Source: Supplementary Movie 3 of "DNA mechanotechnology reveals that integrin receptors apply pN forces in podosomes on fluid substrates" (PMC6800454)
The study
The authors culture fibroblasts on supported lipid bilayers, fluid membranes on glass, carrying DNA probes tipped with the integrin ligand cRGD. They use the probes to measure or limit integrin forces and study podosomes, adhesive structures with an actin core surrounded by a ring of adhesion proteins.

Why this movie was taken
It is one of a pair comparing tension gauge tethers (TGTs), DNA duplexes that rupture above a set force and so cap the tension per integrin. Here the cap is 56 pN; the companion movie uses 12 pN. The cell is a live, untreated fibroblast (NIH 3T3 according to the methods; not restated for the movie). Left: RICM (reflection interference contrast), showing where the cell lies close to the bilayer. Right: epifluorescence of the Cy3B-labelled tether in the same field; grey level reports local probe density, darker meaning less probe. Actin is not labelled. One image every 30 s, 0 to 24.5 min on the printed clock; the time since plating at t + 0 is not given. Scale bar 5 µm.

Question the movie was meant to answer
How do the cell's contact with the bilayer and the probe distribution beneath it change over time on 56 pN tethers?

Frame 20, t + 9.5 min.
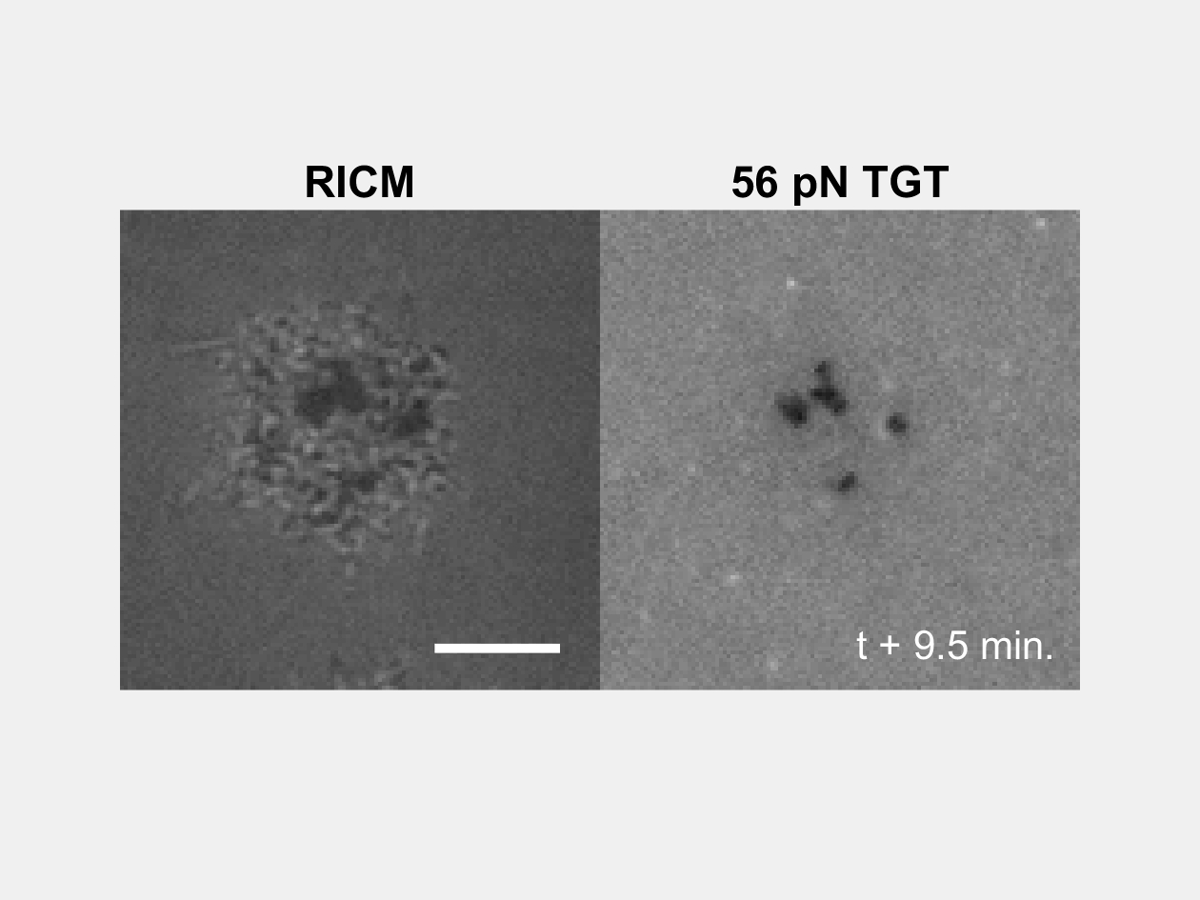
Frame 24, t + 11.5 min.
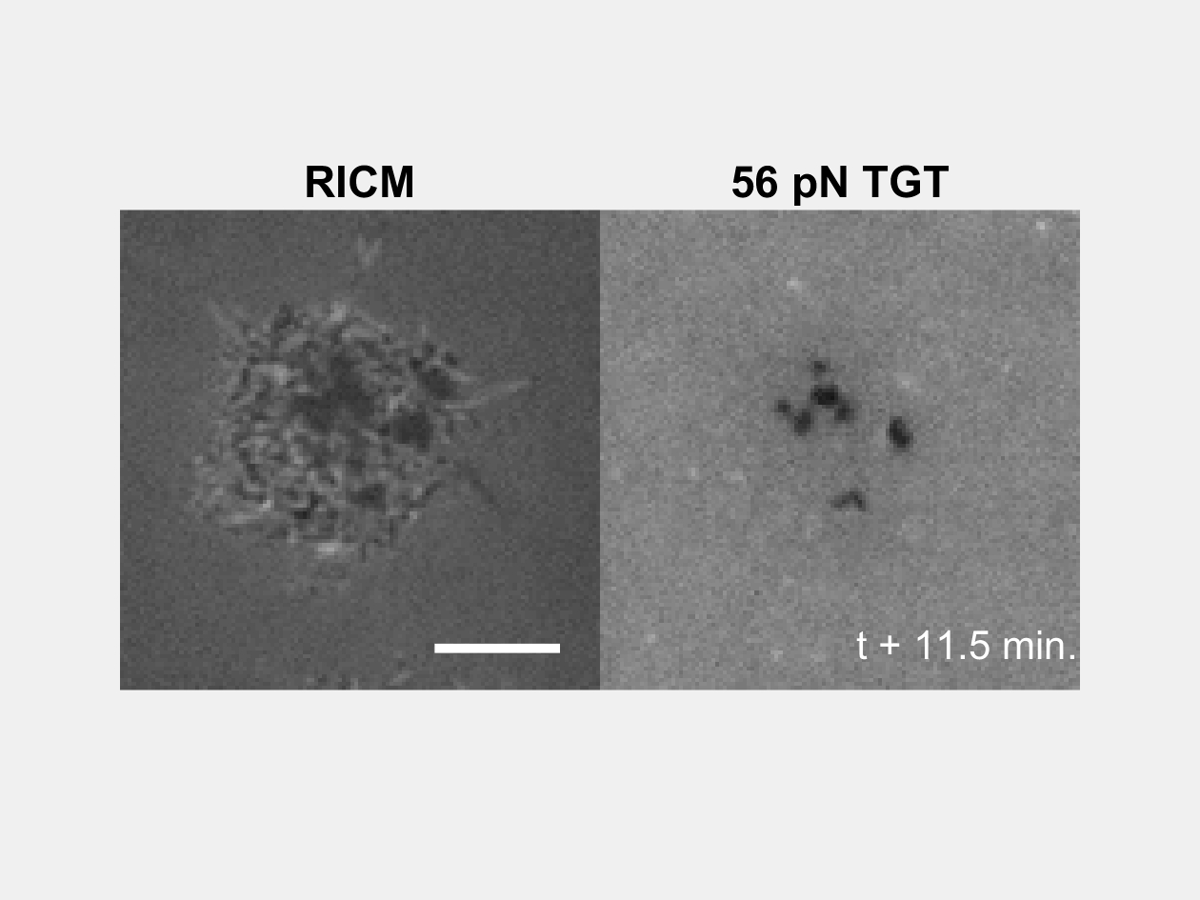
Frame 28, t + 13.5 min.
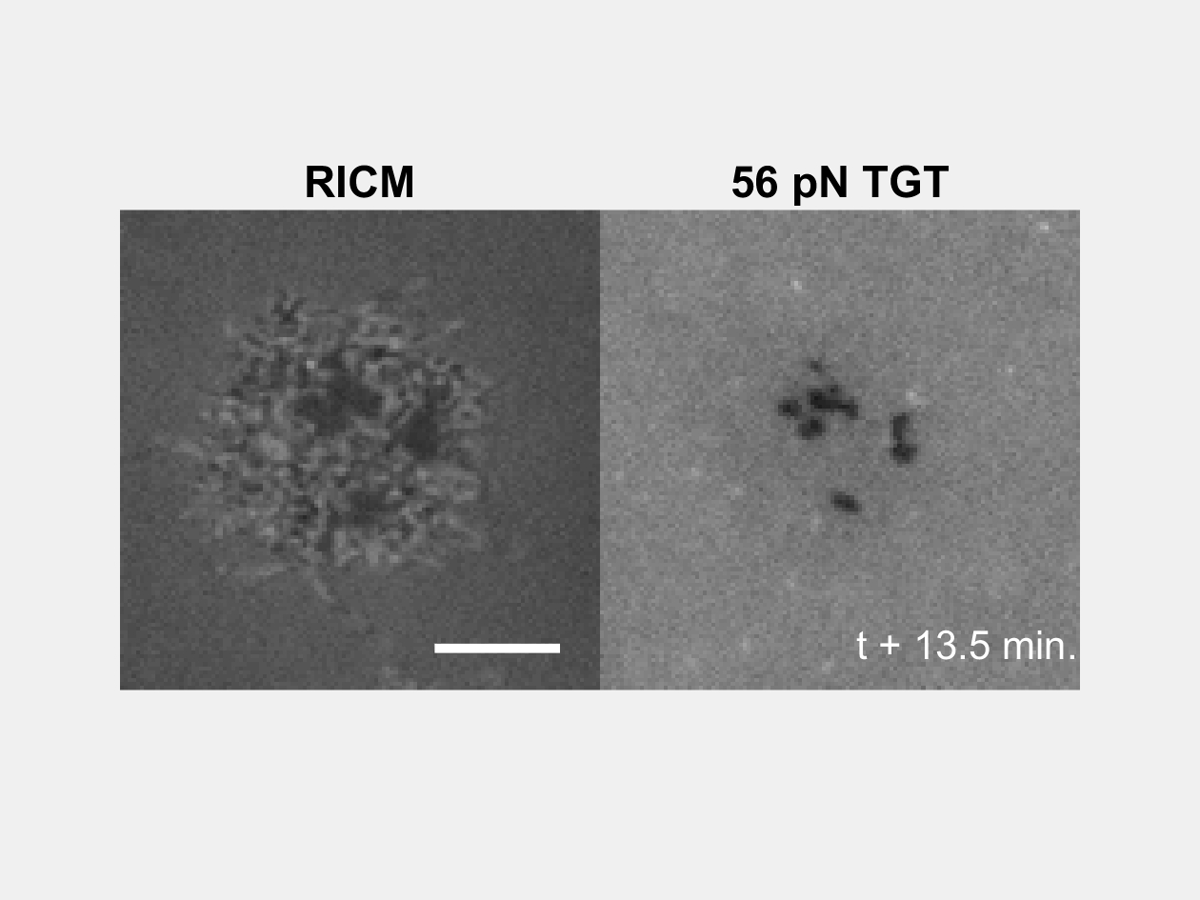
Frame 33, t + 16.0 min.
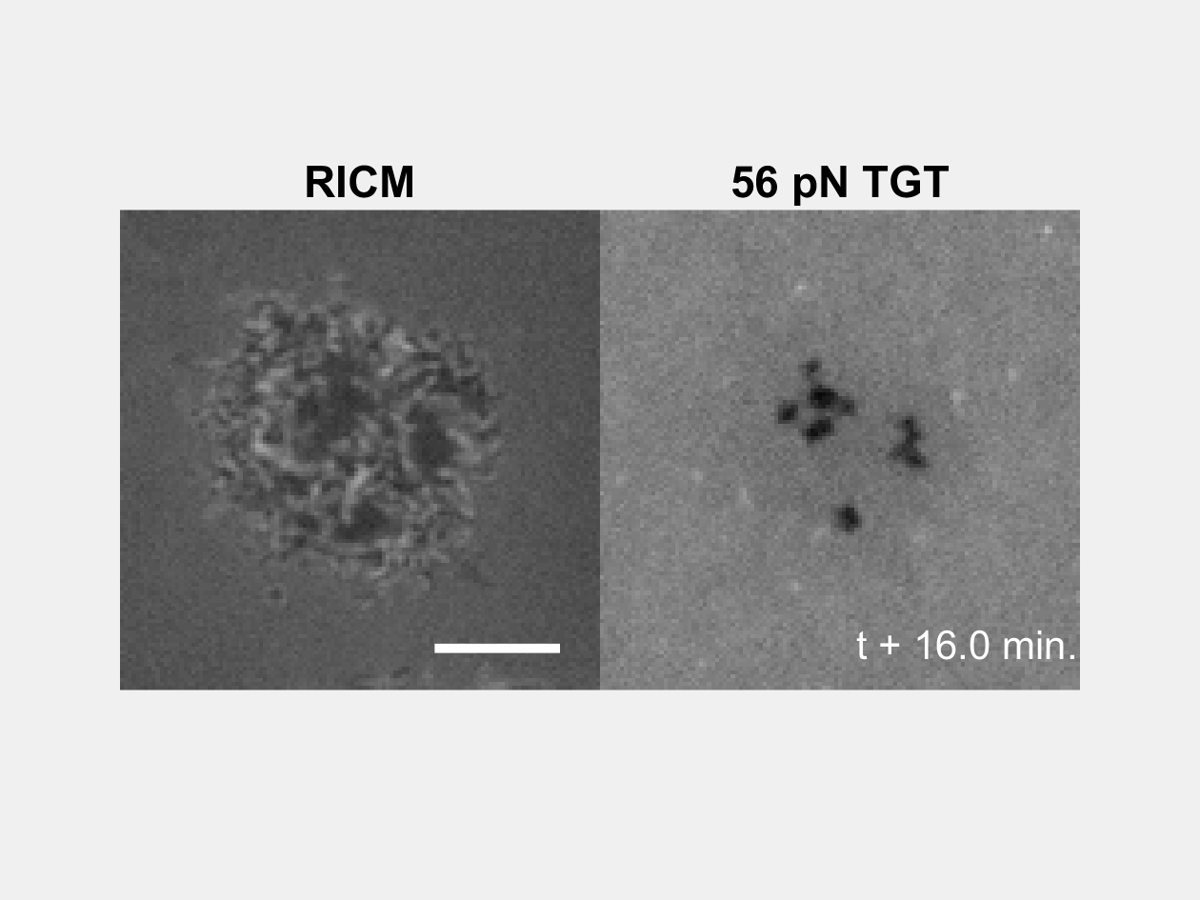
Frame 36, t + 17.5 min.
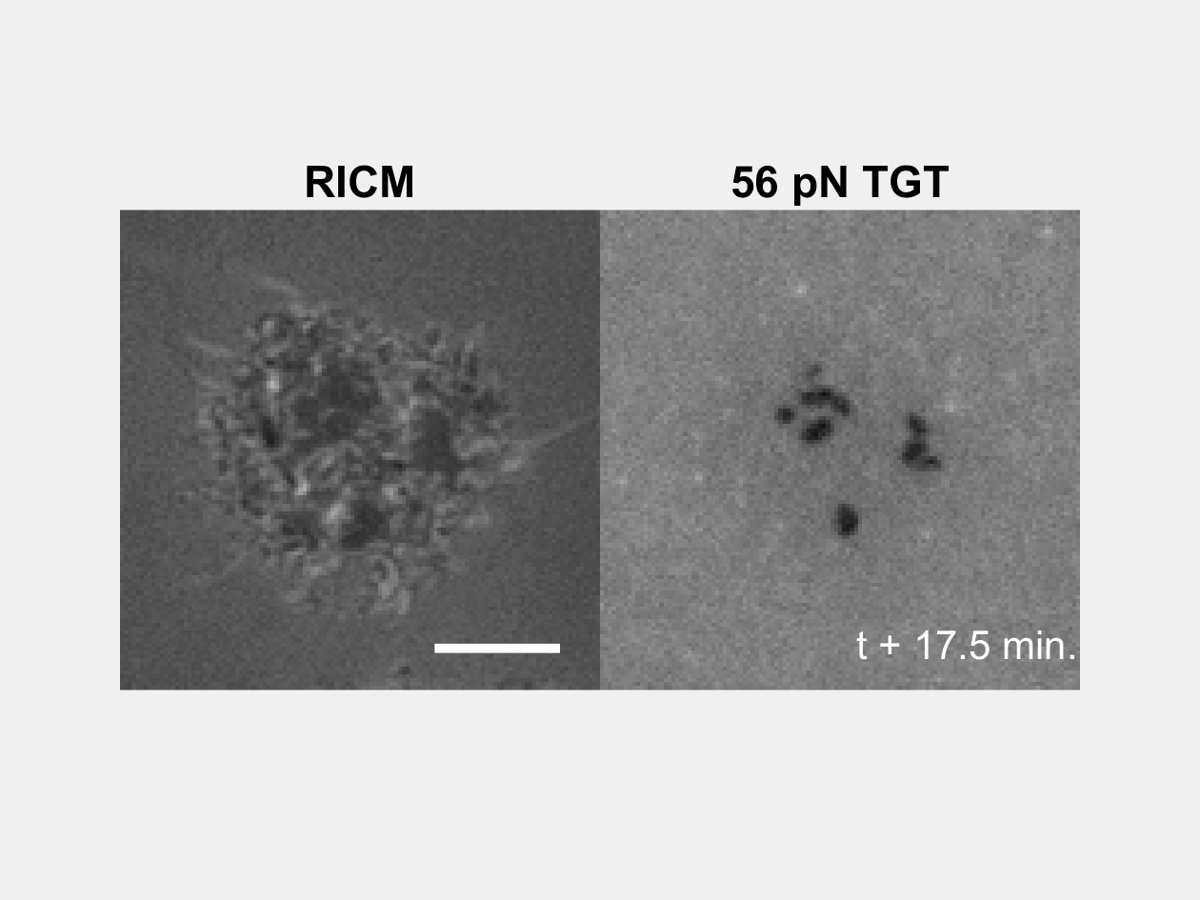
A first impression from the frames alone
The three zones form a nearly equilateral triangle that enlarges as the cell spreads, with no fourth zone between them. Seen: by rough measurement from the contact sheets, the zone centres are about 3.2–3.6 µm apart at 9.5 min. By 18.5 min they are about 4.7–4.8 µm apart, with the three sides still nearly equal. The triangle then distorts somewhat as the original zone shrinks. The linear increase is similar to or slightly larger than the growth of the contact. No new zone appears between them, although close contacts there come and go. My notes treated the outward movements separately and did not describe this spacing. Inference: zones may inhibit each other by competing for membrane tension, actin regulators or integrins, or they may be carried apart passively by a spreading cortex. Foci inside one zone sit less than 1 µm apart, so there would be two length scales: tight packing within zones and wide spacing between them. Three points in one cell can look equilateral by chance.

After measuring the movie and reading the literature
Three podosome groups separate as one cell spreads
In one cell, three groups of podosomes separate from about 3.4 µm to about 4.7 µm apart while the cell spreads, but their near-equal spacing could be chance, and in the paper's other usable movie new groups form between old ones.

The decisive test, group spacing against random placement in many cells on 56 pN tethers, cannot be run: there is one such movie and one triangle. Blocking spreading or myosin is also untested.

The cell rests on a fluid membrane, and each dark spot marks a podosome core excluding probe. From frame 17 the spots form three groups. The first reader saw a nearly equilateral triangle enlarging with the cell, with nothing new between.

The separation is real in this cell. Sides of 3.2-3.6 µm at 9.5 min become 4.4-4.5 µm at 18.5 min, whichever of five ways the centres are defined. The equality is loose: the longest side exceeds the shortest by 18% on average until frame 36, by 6% over frames 37-46, and by 20% at the end. No mature group forms inside, though the interior is mildly depleted.

The link to spreading is weak. Mean side grows 27% and footprint radius about 20%, but out of step: one side stays flat while radius grows 12%, and most separation comes when radius grows 4%. After correcting for stage drift, group A hardly moves, B moves 1.1 µm and C 1.9 µm. Measured from the centre of the footprint, B and C do not move outward.

Random triples are as equilateral in 1-6% of draws at frames 17-28, and in 0.1% or less at the most regular frames, but the shortest side is unremarkable under most nulls. The pattern was chosen after being seen, and frames are not independent.

Movie 1, one cell on another probe, has more groups. Podosomes bunch above chance in 4 of 4 frames (69-92% have a neighbour within 1.6 µm, against 29-51% at random). Group spacing falls, unevenly, from 4.2 to 3.1 µm (5.3 to 3.5 with a looser cut-off) as footprint radius rises from 10.7 to 12.4 µm; it exceeds the random mean in 7 of 8 comparisons but leaves the 95% band in only 1. Movie 2 has too few spots to test.

The paper already reports outward movement, common nucleation sites and splitting (Supplementary Fig. 14), and Fig. 6c shows a 56 pN cell with three groups. Other printed cells are irregular. A model has protrusions repel, but at about 1 µm.

I judge this ordinary: local multiplication at a few sites that separate as the cell extends unevenly. What is seen is the separation; its cause is untested. Repulsion is not excluded, but one triangle cannot establish it.

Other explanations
1. Mutual inhibition between zones (about 12%). The tests it needs are zone spacing against random placement in many 56 pN cells, and blocking spreading or myosin II: neither can be run here (one 56 pN movie, no such perturbation). FOR: random triples are as equilateral in 1-6% of draws at frames 17, 20, 28, in 3-5% at frame 50, and in 0.1% or less at frames 38 and 40, which are the most equilateral ones; Movie 1 group spacing exceeds the null mean in 7 of 8 comparisons. AGAINST: one triangle, noticed post hoc, non-independent frames; its shortest side is unremarkable under most nulls (p 0.03-0.66 at frames 17-28, 0.02-0.35 at frames 38-40); only 1 of 8 Movie 1 comparisons leaves the 95% band, barely (4.34 against 4.32 µm), and the eight are four frames of one cell at two cut-offs; new groups insert there; Fig. 4a shows groups close together on one side of a cell; the paper reports minimal mechanical crosstalk between podosomes. 
2. Chance positions of three sites, no spacing rule (about 15% as a stand-alone reading; also built into the best explanation for the equal sides). 
3. Uniform dilation with the cell (about 8%): contradicted by the unequal timing and by near-constant radial positions of B and C. 
4. Artefact (about 5%): drift is real but cannot change distances between zones; centroid definition moves sides by up to 0.5 µm at frame 34 but not the trend.

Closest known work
Nearest paper opened: PMC6800454 itself (same system; outward movement, local nucleation, splitting, a three-zone 56 pN cell in Fig. 6c). What is left as new is only the measured inter-group distances over time in one cell. 
PMC5765046 (opened, passages): podosome rosettes in Src-transformed fibroblasts form de novo or by fission; similar groups, different cells and substrate; spacing not described in the passages read. 
PMC7140849 (opened, passages): theory in which protrusions repel and settle about 1 µm apart; the focus scale, not the 3-5 µm zone scale. 
PMC5062568 (opened, passages): coordination over 6-8 µm inside dendritic-cell podosome clusters; not repulsion between clusters. 
PMC7070051 and PMC4846324 (opened, passages): fibroblasts on RGD membranes; no spacing. 
PMC3251131 and PMC3898747: could not be opened; known only by title, as leads for outward movement and podosomes on RGD membranes.

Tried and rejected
Two Movie 1 runs were discarded for a wrong scale and panel crop; only a check is used. Its detector also marks some ring gaps as foci and its footprint is crude, so its counts are approximate. Border phase correlation and specks both show drift. A faint spot between A and B (frames 28-38) was considered as a fourth zone; it stays within a generally dim interior and is not counted. First footprint masks were too wide; tighter ones gave similar growth. An earlier draft said B and C move the way the cell extends; C in fact moves down and left, so that was narrowed.

